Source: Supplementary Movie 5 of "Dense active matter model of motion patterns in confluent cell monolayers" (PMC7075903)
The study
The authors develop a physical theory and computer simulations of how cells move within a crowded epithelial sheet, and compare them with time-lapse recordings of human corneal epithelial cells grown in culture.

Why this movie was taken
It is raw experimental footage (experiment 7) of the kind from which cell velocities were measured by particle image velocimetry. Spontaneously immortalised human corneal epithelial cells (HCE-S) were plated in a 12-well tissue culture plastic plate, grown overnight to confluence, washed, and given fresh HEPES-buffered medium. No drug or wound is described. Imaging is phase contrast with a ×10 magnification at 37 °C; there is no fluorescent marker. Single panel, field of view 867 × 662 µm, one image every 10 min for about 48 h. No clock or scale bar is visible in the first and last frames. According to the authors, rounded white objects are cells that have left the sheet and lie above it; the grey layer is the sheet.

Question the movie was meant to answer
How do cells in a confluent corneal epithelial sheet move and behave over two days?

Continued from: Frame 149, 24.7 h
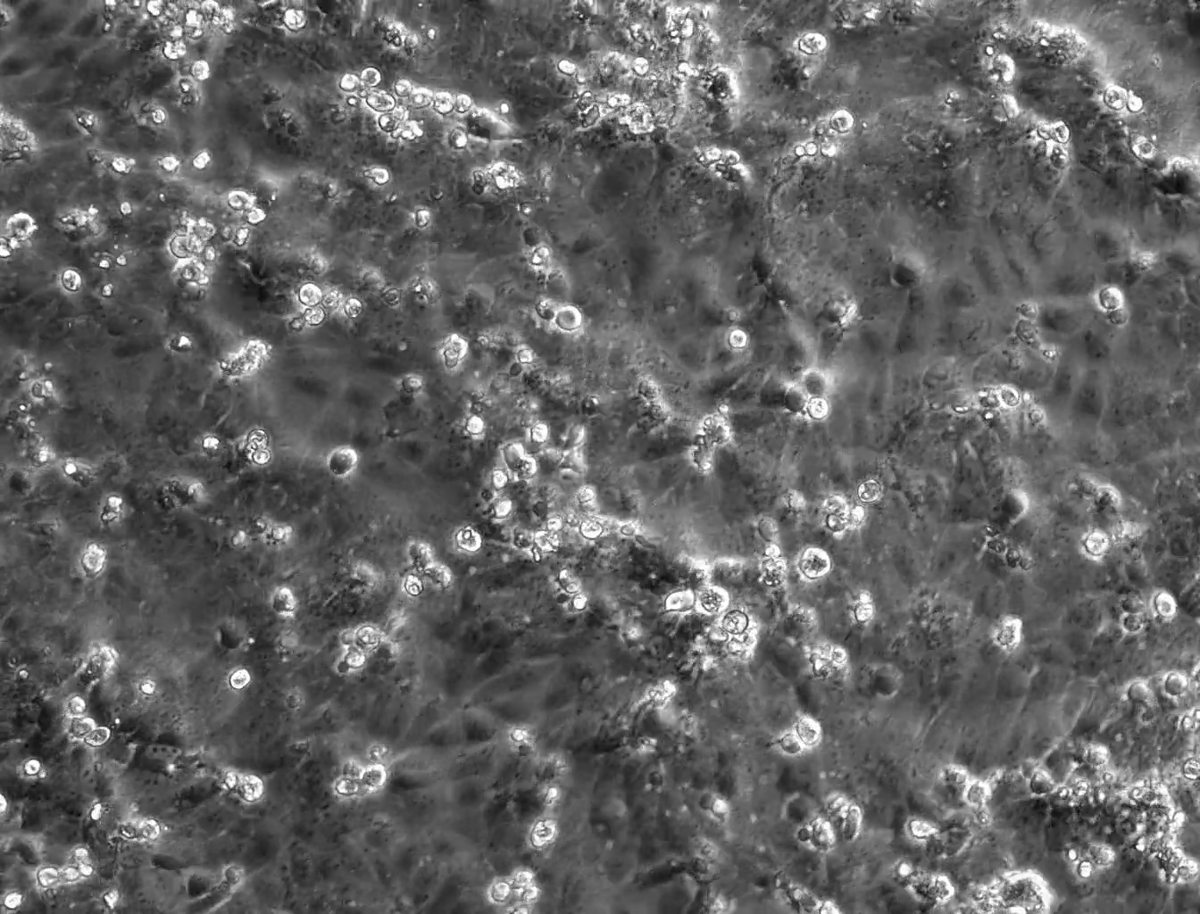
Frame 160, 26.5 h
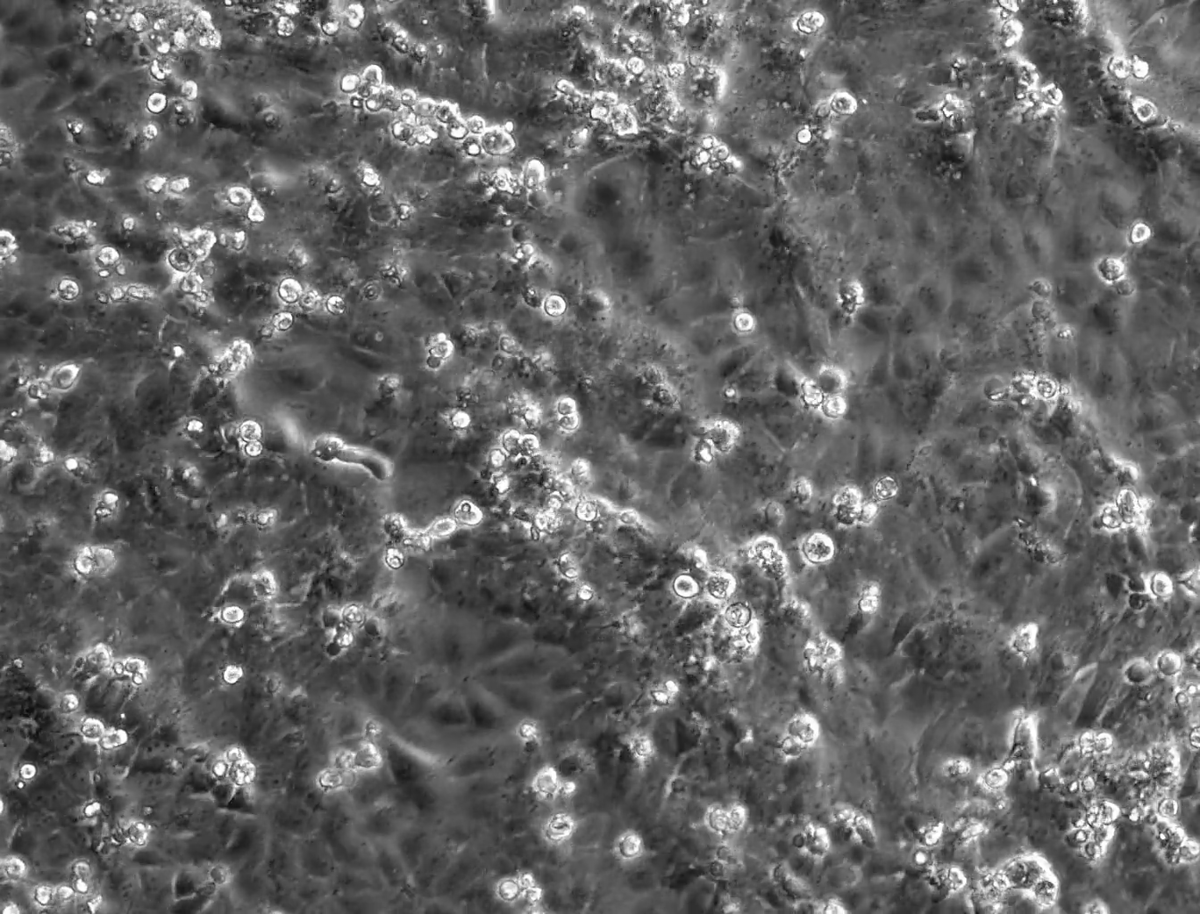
The sheet is releasing tension around the failing mass left of centre, and cells peel away there in minutes after hours of slow build-up. On its left, a faint edge beside a round cell draws into a taut, refractile strand by 26.2 h; by 26.5 h the strand has become a row of rounded cells, still linked. Probably weakly attached cells round up once substrate grip fails, while some cell contacts hold. Further left, a smooth round body gains a dark extension at 26.2 h that stands up as a curved, thick-edged fold by 26.5 h, probably a lifted flap or several cells curling up.

The smooth cell below the right-hand clusters stays single, then collapses into small refractile fragments at about 25.5 h, which favours a swollen, dying cell over mitosis.

Below the strand, flattened cells radiating from a common centre become clearly resolved. Riders above them shift 15–28 µm up or leftward, while those below move far less, so this patch is probably being stretched. The upward flow persists at full strength at the upper right, where riders rise another 21–28 µm at about 12–15 µm/h, but it slows lower down on the right to roughly 10–15 µm. No bare gap opens.

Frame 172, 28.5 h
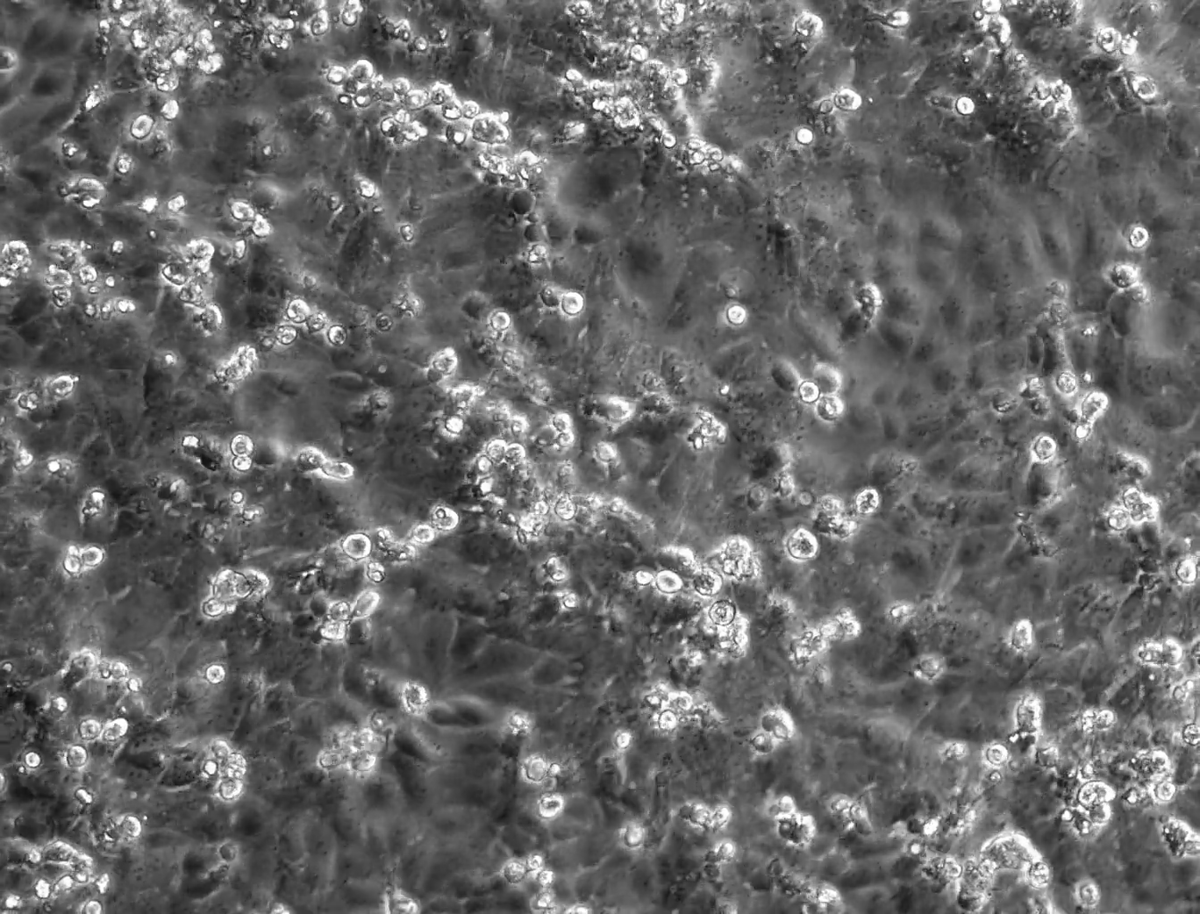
The sheet keeps releasing cells at the edges of its well-resolved patches, while the right-hand upward flow stalls in its upper part. Riders at upper and middle right mostly shift less than 10 µm, although the clusters at lower right still rise about 11–18 µm. Left of centre, the linked row of rounded cells moves about 12–17 µm leftward, and bodies at upper left descend about 10–20 µm, so local flows remain unequal.

The curved, lifted fold shortens by about 27.2 h into a compact, two-lobed body, favouring retraction of a few loosely held cells over a stable flap. Detachment then spreads beyond the linked row's left end, where a strand at 27.8 h becomes a round cell by 28.5 h.

Near the centre of the radiating cells, a curved refractile body appears at 27.5 h and is round by 27.8 h. In other epithelia, neighbours converge around an extruding cell; that is plausible here, though a superficial cell could simply have peeled away. No bare gap opens, so neighbours probably spread beneath departing cells.

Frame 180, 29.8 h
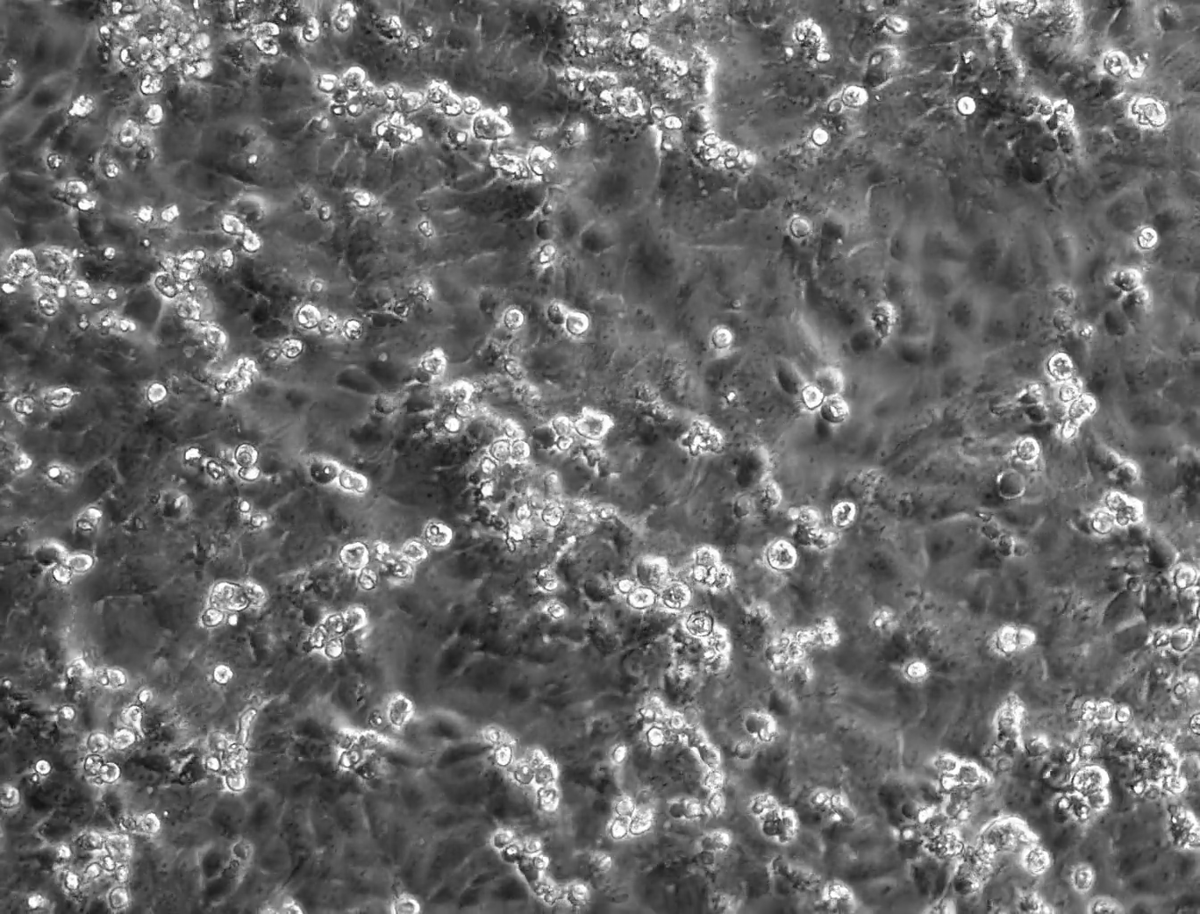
The sheet has reversed around the radiating, well-resolved cells: what looked stretched at 26.5 h is now probably being compressed. Riders to the right of this patch move about 17–22 µm leftward and slightly down in 1.3 h, faster than most earlier drifts, while several farther left shift only about 5–10 µm rightward. The flattened cells lose their clear outlines as this happens, as crowding would predict, though local tilt or focus could contribute. Near the upper right edge, the former upward flow has also turned, and riders there now drop by up to about 18 µm.

Below the patch, cells peel off at its margin. A thin refractile strand stands up by 29.2 h and collapses into a row of rounded, linked cells within the next 10–20 min. To its right, a striated fold at 28.7 h compacts into rounded bodies, and a dark curved strand near 29.7 h breaks into a chain. At far right, an elongated strand retracts into a round cell within about 40 min. Substrate grip probably fails before cell–cell contacts in these places. The underlying layer shows no bare gap.

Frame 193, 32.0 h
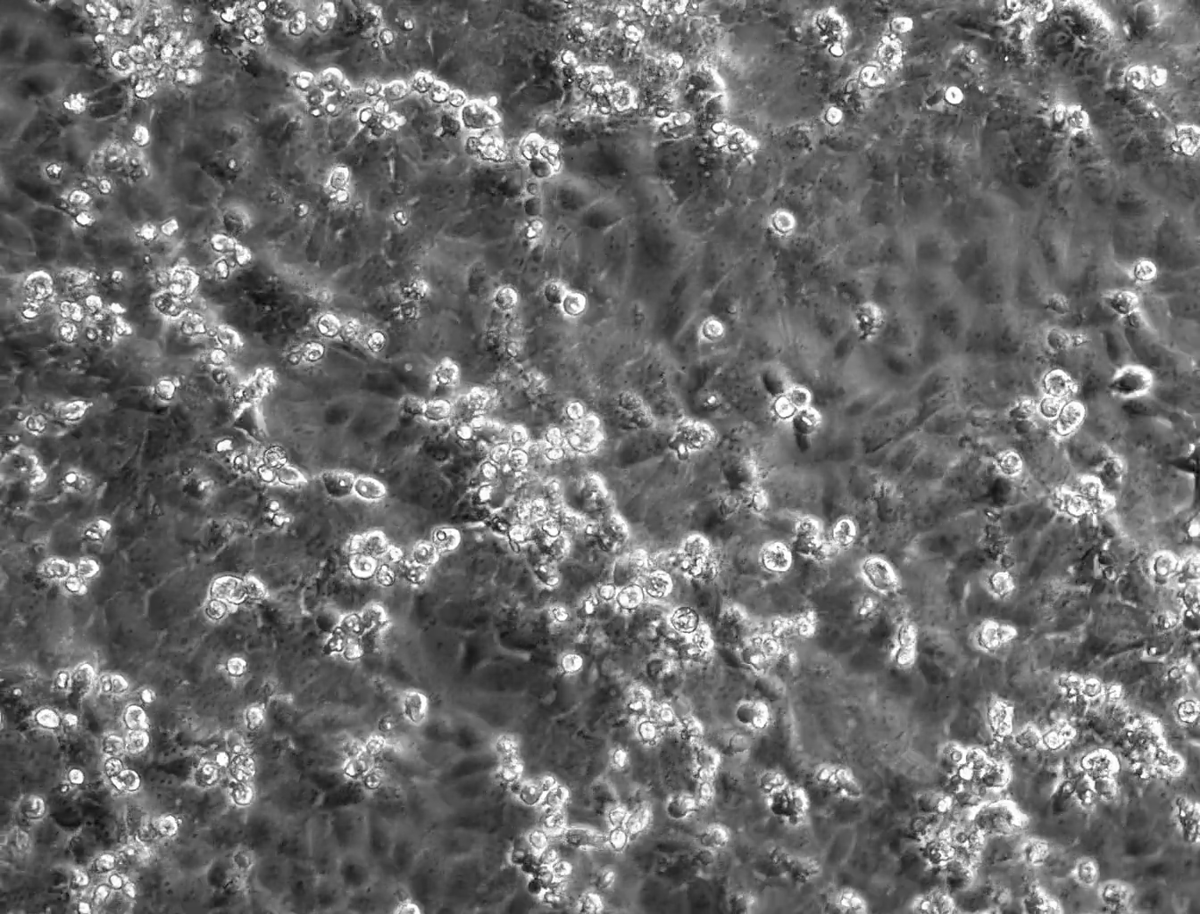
The sheet keeps converging on its central mass, and the downward motion at the upper right continues. In 2.2 h, riders left of the mass move about 10–16 µm rightward and several to its right about 10–17 µm leftward. Those near the upper right edge drop roughly 13–25 µm while the clusters at lower right rise about 6–15 µm, so the right side is now closing on itself. This supports transient flows set by neighbours rather than a fixed direction.

Between the mass and the right-hand clusters, a dark fold appears by 31.0 h, sharpens by 31.3 h, and has become two refractile bodies by 32.0 h. This takes about an hour, against several for the earlier central-right fold, so the fold was probably weakly attached. Nearby, a small round cell emerges by 31.0 h, and a smooth, rounded body collapses to a granular remnant within about 20 min of 31.0 h, probably a swollen, dying cell rupturing. A refractile oval stands up near the right edge at 32.0 h, probably another superficial cell lifting. The layer shows no bare gap.

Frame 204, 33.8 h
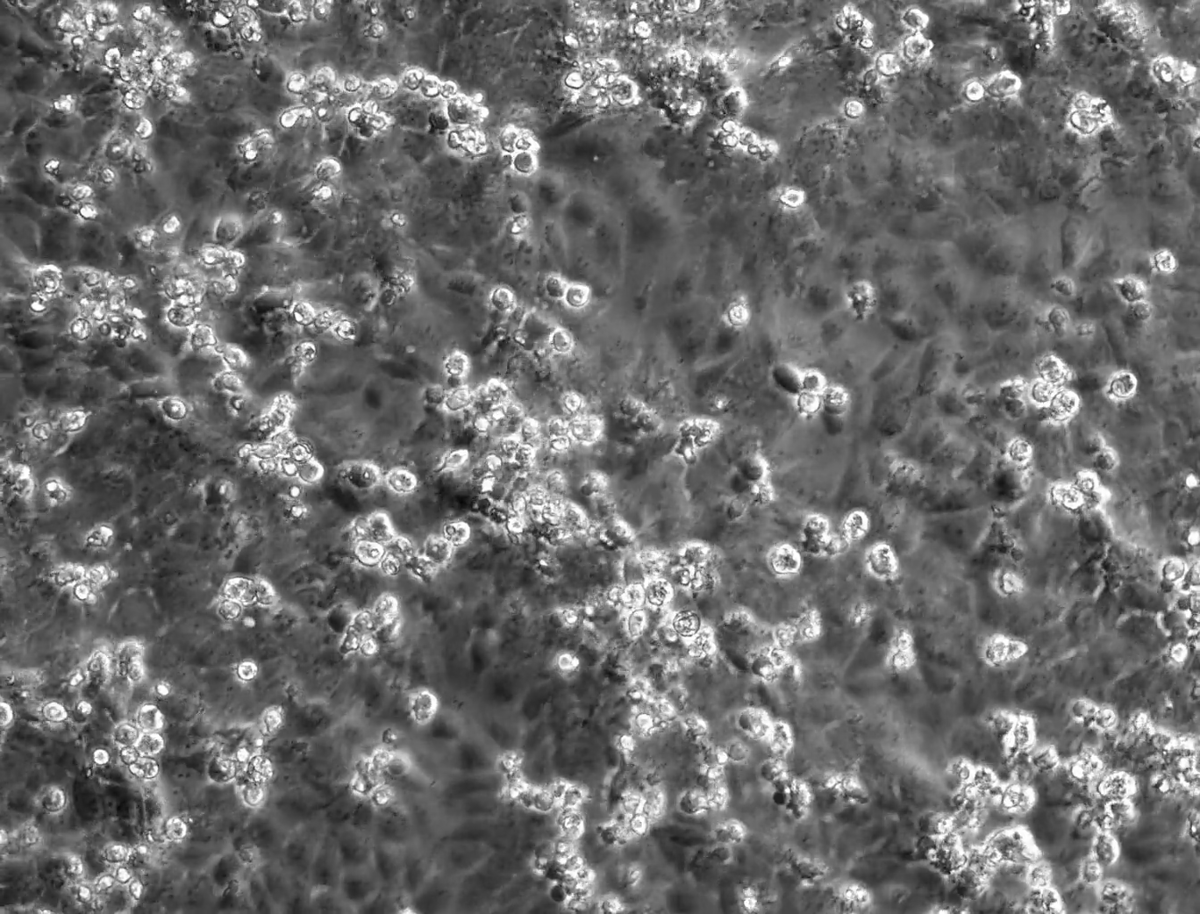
The sheet is now pulling apart on its right side, so the leftward convergence of the last interval has lapsed there. In 1.8 h, riders at upper right move about 12–20 µm upward, most also rightward, while several at lower right move about 10–18 µm downward. Left of the central mass, two linked cells still advance about 17–23 µm rightward, so this flow outlasts the reversal opposite it, again suggesting local control by neighbours.

Peeling continues. Right of and below the central mass, a thin strand stands up by 32.3 h, thickens by 32.7 h, shortens to an oval by 33.0–33.2 h and becomes rounded cells by 33.5–33.8 h. Such contraction probably follows loss of substrate grip. The refractile oval near the right edge also becomes round, supporting retraction of a lifted cell.

At lower left, a dark, striated patch emerges from about 33.2 h, possibly the next fold. The layer shows no bare gap.

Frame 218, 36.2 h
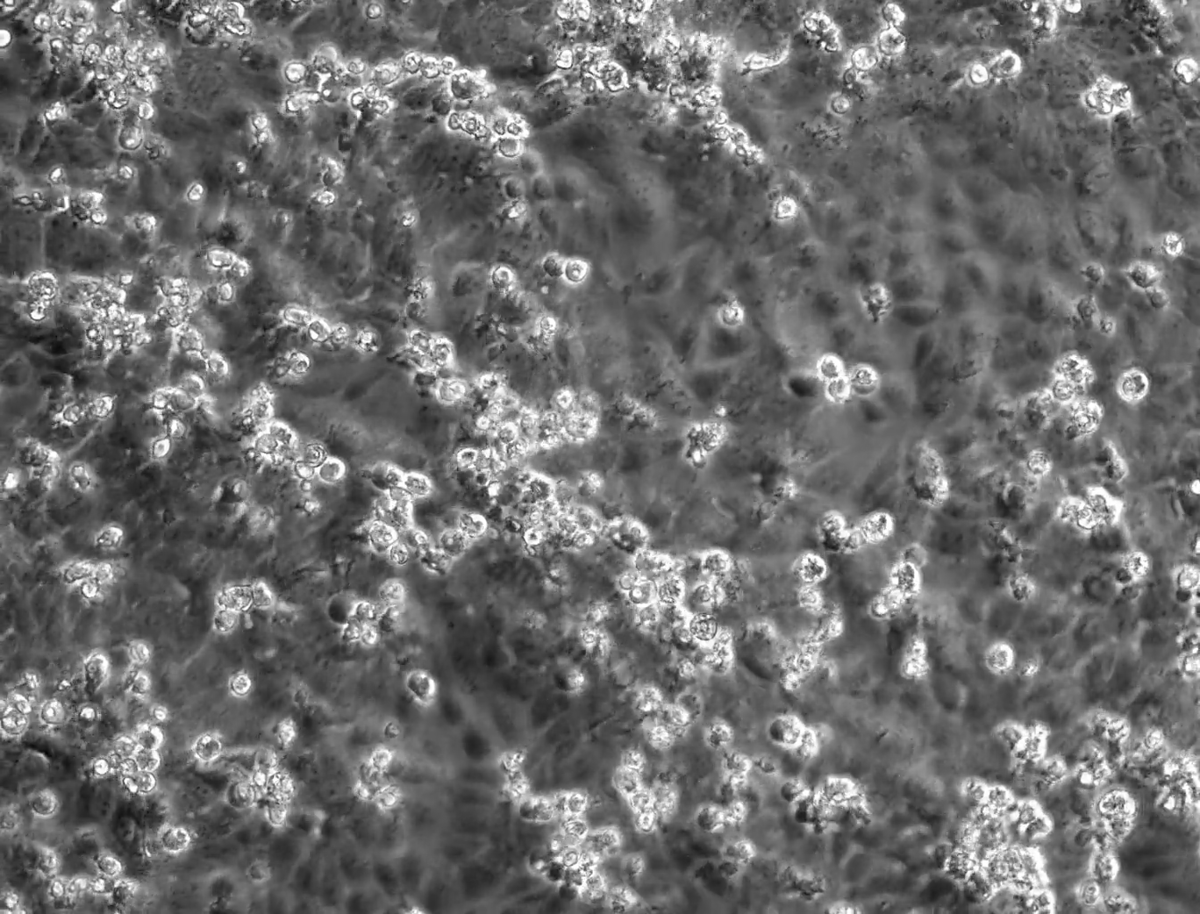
The sheet is still pulling apart right of centre, and the cells there probably flatten as they stretch. In 2.4 h, several riders right of the central mass move about 15–20 µm rightward, while a round cell nearer it shifts about 6 µm leftward. Cells toward the upper right become better resolved, the converse of the outlines lost during compression at 29.8 h, although focus could contribute. Rightward flow left of the mass persists at about 10–17 µm, but riders above the mass move about 15 µm upward.

Local contraction continues. Below the stretched area, striated granular material gathers into a compact clump by 35.0–35.3 h and then an oval rosette. At the mass's upper-left margin, a dark fold at 35.0–35.3 h becomes a refractile clump by 35.8 h. A refractile strand at upper centre, however, stays extended from about 35.0 h to 36.2 h, so its ends probably remain anchored. The lower-left dark patch has not sharpened into a clear fold. No bare gap appears.

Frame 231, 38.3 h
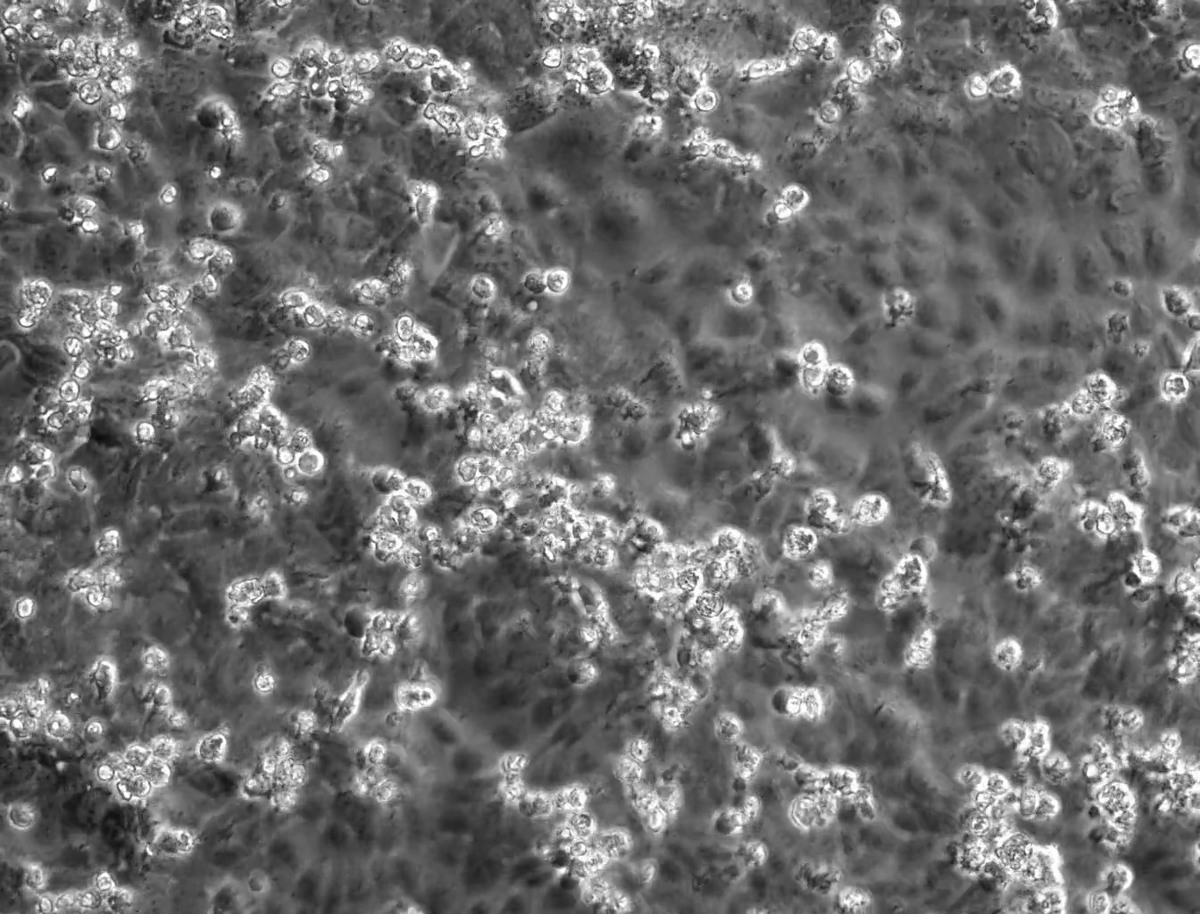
The sheet keeps pulling apart right of centre, and the flattened cells there stay well resolved, supporting the link between stretch and clear outlines. In about 2 h, riders near the right edge move 20–30 µm rightward, while a group of rounded cells nearer the central mass moves about 14 µm leftward. At upper centre, a clump thins into separate clusters, and a fine taut edge forms near its left side, probably bearing that tension.

The long-lived rightward flow just left of the mass has now reversed, by about 12 µm, although a cell farther below still moves about 17 µm rightward. Riders below and right of the mass rise roughly 15–23 µm, so local flows remain independent.

Cells keep lifting. At lower left, a refractile strand stands up by 37.7 h and persists, and the strand at upper centre also remains extended, so both are probably still anchored. At upper left, two smooth, dark cells have rounded up; swelling, detachment or mitosis could explain them, and neither has visibly divided. No bare gap appears.

